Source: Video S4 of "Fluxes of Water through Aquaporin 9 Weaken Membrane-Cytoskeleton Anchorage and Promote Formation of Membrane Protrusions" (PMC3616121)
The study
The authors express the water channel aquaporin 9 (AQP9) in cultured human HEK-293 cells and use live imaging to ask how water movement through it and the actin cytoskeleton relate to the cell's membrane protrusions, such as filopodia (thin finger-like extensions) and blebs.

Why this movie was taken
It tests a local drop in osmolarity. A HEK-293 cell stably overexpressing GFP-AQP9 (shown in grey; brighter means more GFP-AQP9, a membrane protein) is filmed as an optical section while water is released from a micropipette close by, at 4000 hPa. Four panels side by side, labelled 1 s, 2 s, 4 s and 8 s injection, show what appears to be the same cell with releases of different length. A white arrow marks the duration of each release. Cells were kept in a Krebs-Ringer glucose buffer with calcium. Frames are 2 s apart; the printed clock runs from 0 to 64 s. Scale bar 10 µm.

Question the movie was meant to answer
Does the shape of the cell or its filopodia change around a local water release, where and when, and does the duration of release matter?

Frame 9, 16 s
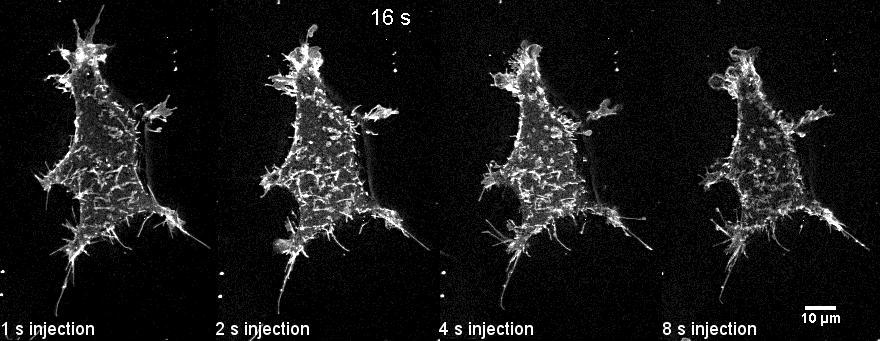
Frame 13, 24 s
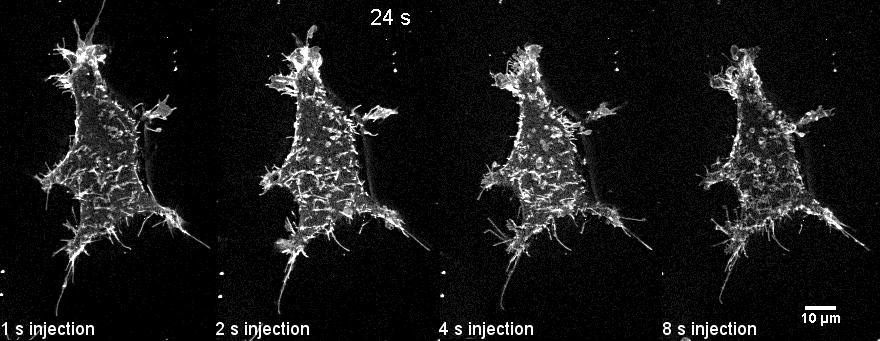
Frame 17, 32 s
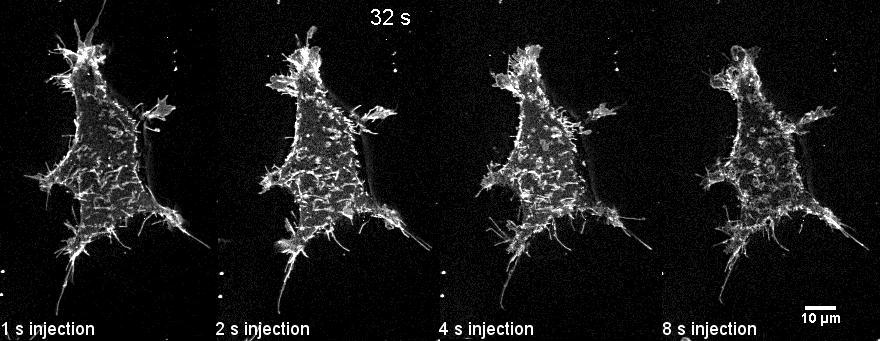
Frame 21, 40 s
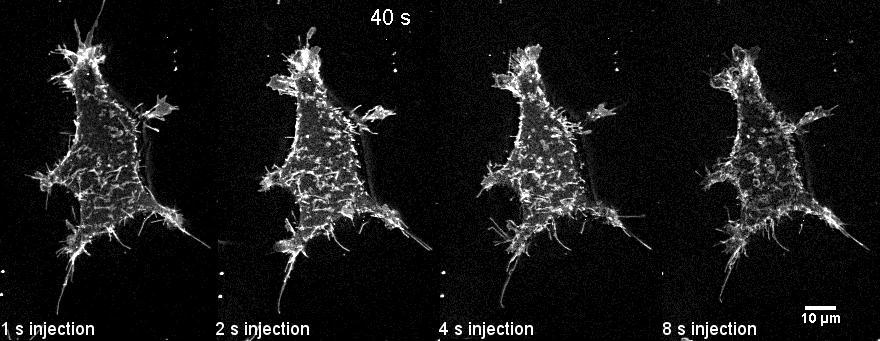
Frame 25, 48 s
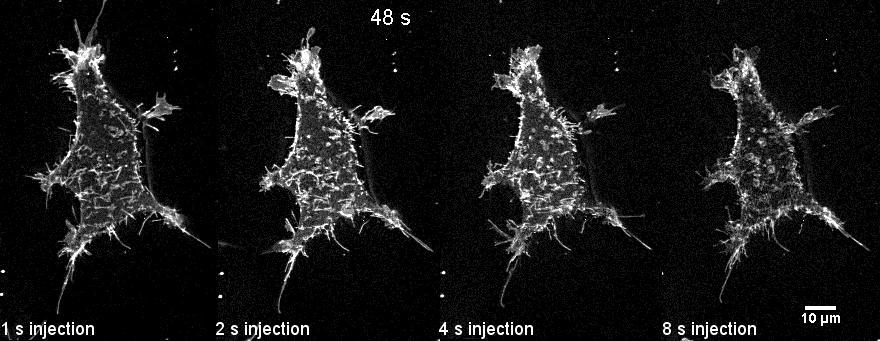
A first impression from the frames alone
New GFP-AQP9 rings form under or over the body only after the water stops, then close to spots. Seen: rings or spots of about 1-2 µm appear at about 14-18 s while outward bulbs shrink. Their number rises from none (1 s) to about two (2 s) and about seven (4 s and 8 s), and several 8 s rings lose their dark centres between 40 and 56 s. Nearby ridges keep their pattern, which argues against simple refocusing. Established in other adherent cells (PMC4490354): restored osmolarity produces inward pockets of expelled water that collapse to bright membrane. Inference: these are such pockets, here made by a local pulse and in AQP9-rich membrane, although a local release leaves the body outline almost unchanged.

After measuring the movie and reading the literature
Water pulse leaves delayed rings over the cell
In two of two water-treated cells, about 10 seconds or more after water arrived, small round rings opened in the membrane over the cell body, and in the one cell followed longer most of them closed to bright spots; they resemble the water pockets known to form under attached cells, but which way they point was not tested.

What cannot be tested comes first: no z-stack, dye, actin label, AQP9-free cell or osmolarity record exists, so the movie cannot say whether the rings point inward, whether stopping the water triggers them, or whether AQP9 matters.

What is seen is real. A puff of water turns filopodia into strings of beads within seconds. Later, as these recede, round objects about 1.3-2.3 µm across open over the body. By eye, rings and spots number none, two, five to six and six after 1, 2, 4 and 8 s. A stricter open-ring template finds none before water in any trial and 0, 1, 1 and 3 afterwards, up to 5 in the 8 s trial. So the 8 s result is firm, while the difference between 2 s and 4 s is not; at least two 8 s sites held a spot beforehand. Twelve of fourteen sites reach half-brightness at 14-16 s, about 10-12 s after water starts whatever its duration. Three of four measured 8 s rings then fill in; the fourth stays open. Fluorescence is kept at the clearest ring but falls at some 2 s and 4 s sites.

Refocusing is unlikely: ridges between rings hold their pattern (correlation 0.88-0.94) and drift is under a pixel. The rings repeat in the other water movie, S3: none before water, three at the end in the one water cell, none at any time in the one buffer cell. At least three S3 rings inflate out of existing ridges. The buffer cell has almost no ridges, so it is an imperfect control.

The best explanation, about 65%, is established biology. Attached cells recovering from dilution make vacuole-like dilations: central, ventral, 2 µm pockets of expelled water that collapse to bright membrane and can be seeded by folds (PMC4490354). Against it, those form when isotonic medium is restored abruptly, and no one restored it here. Late outward blebs and swollen endosomes remain possible. Duration is confounded with trial order in a single cell.

The paper describes outward protrusions only. Fig. 6C's hand count of body 'bleb-like protrusions' (9%, then 42-49%) may include some rings, but no text or opened figure reports delayed, closing pockets.

This is a new case of a known kind, in two cells. What is left as new is that seconds of local dilution, or a 1% addition of water, may suffice. Z-stacks with extracellular dye, on glass and water-permeable gel, with and without AQP9, one pulse per cell, would decide it.

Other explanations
1. Outward blebs on the body membrane (about 17%). For: the paper reports body blebs after pulses >=2 s, which matches where rings appear; S3 rings arise from ridges, which may be outward folds. Against: edge and filopodial bulbs are up by 6 s and recede while these rings are only opening. Sidedness is not measured.
2. Endosomes or macropinosomes swelling or arriving (about 12%). For: larger endosomes after hypotonic recovery (PMC6181995); some 8 s sites were spots beforehand. Against: in-place, near-synchronous opening and, in S3, growth from surface ridges.
3. Focus or flow artefact (about 4%). Against: ridge correlation 0.88-0.94, drift <1 px; the buffer cell's body brightness falls from 57 to 23 yet gives no ring. Limits: that cell has almost no ridges, and a small axial shift is not excluded.
4. Light or repeated-pulse damage (about 2% as sole cause). It could by itself explain the rise with duration; S3 is a separate cell outside that series.

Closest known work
Nearest: PMC4490354 (opened). Same: size, central position, appearance after hypo-osmotic exposure, growth with shock, collapse to bright membrane, seeding by folds, many cell types. Left as new: a 1-8 s local puff or 1% bath addition, with no imposed return to isotonic medium, in GFP-AQP9 HEK cells (one cell each).
PMC6181995 (opened): VLDs on hypo-to-isotonic shift, reabsorbed in a couple of minutes; larger endosomes also form; no aquaporin or local pulse.
PMC10569792 (opened): stretch-made evaginations; no VLD result in the passages searched.
PMC3616121 (source, opened): outward protrusions only.
Reuzeau 1995 (reversible VLDs in neurons): not opened, known from the citation in PMC4490354.

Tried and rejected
Dose step between 2 s and 4 s: open-ring template gives 1 and 1. Reuse of ring sites across trials: not closer than chance (p = 0.12, 0.22). Gain detector in S3: unreliable, null interval 24 vs 27; replaced by the ring template and strips (a check was centred off the rings). S3 template at 0.60 also gives 2 during early swelling (1 at 0.65), so the late rise rests on 0.65-0.70. Peripheral bulb area: dominated by new filopodia. Automatic centring failed for one 8 s and one 2 s ring. Searches 17, 18, 25, 26, 29-31 found no aquaporin-VLD paper; weak evidence of absence.

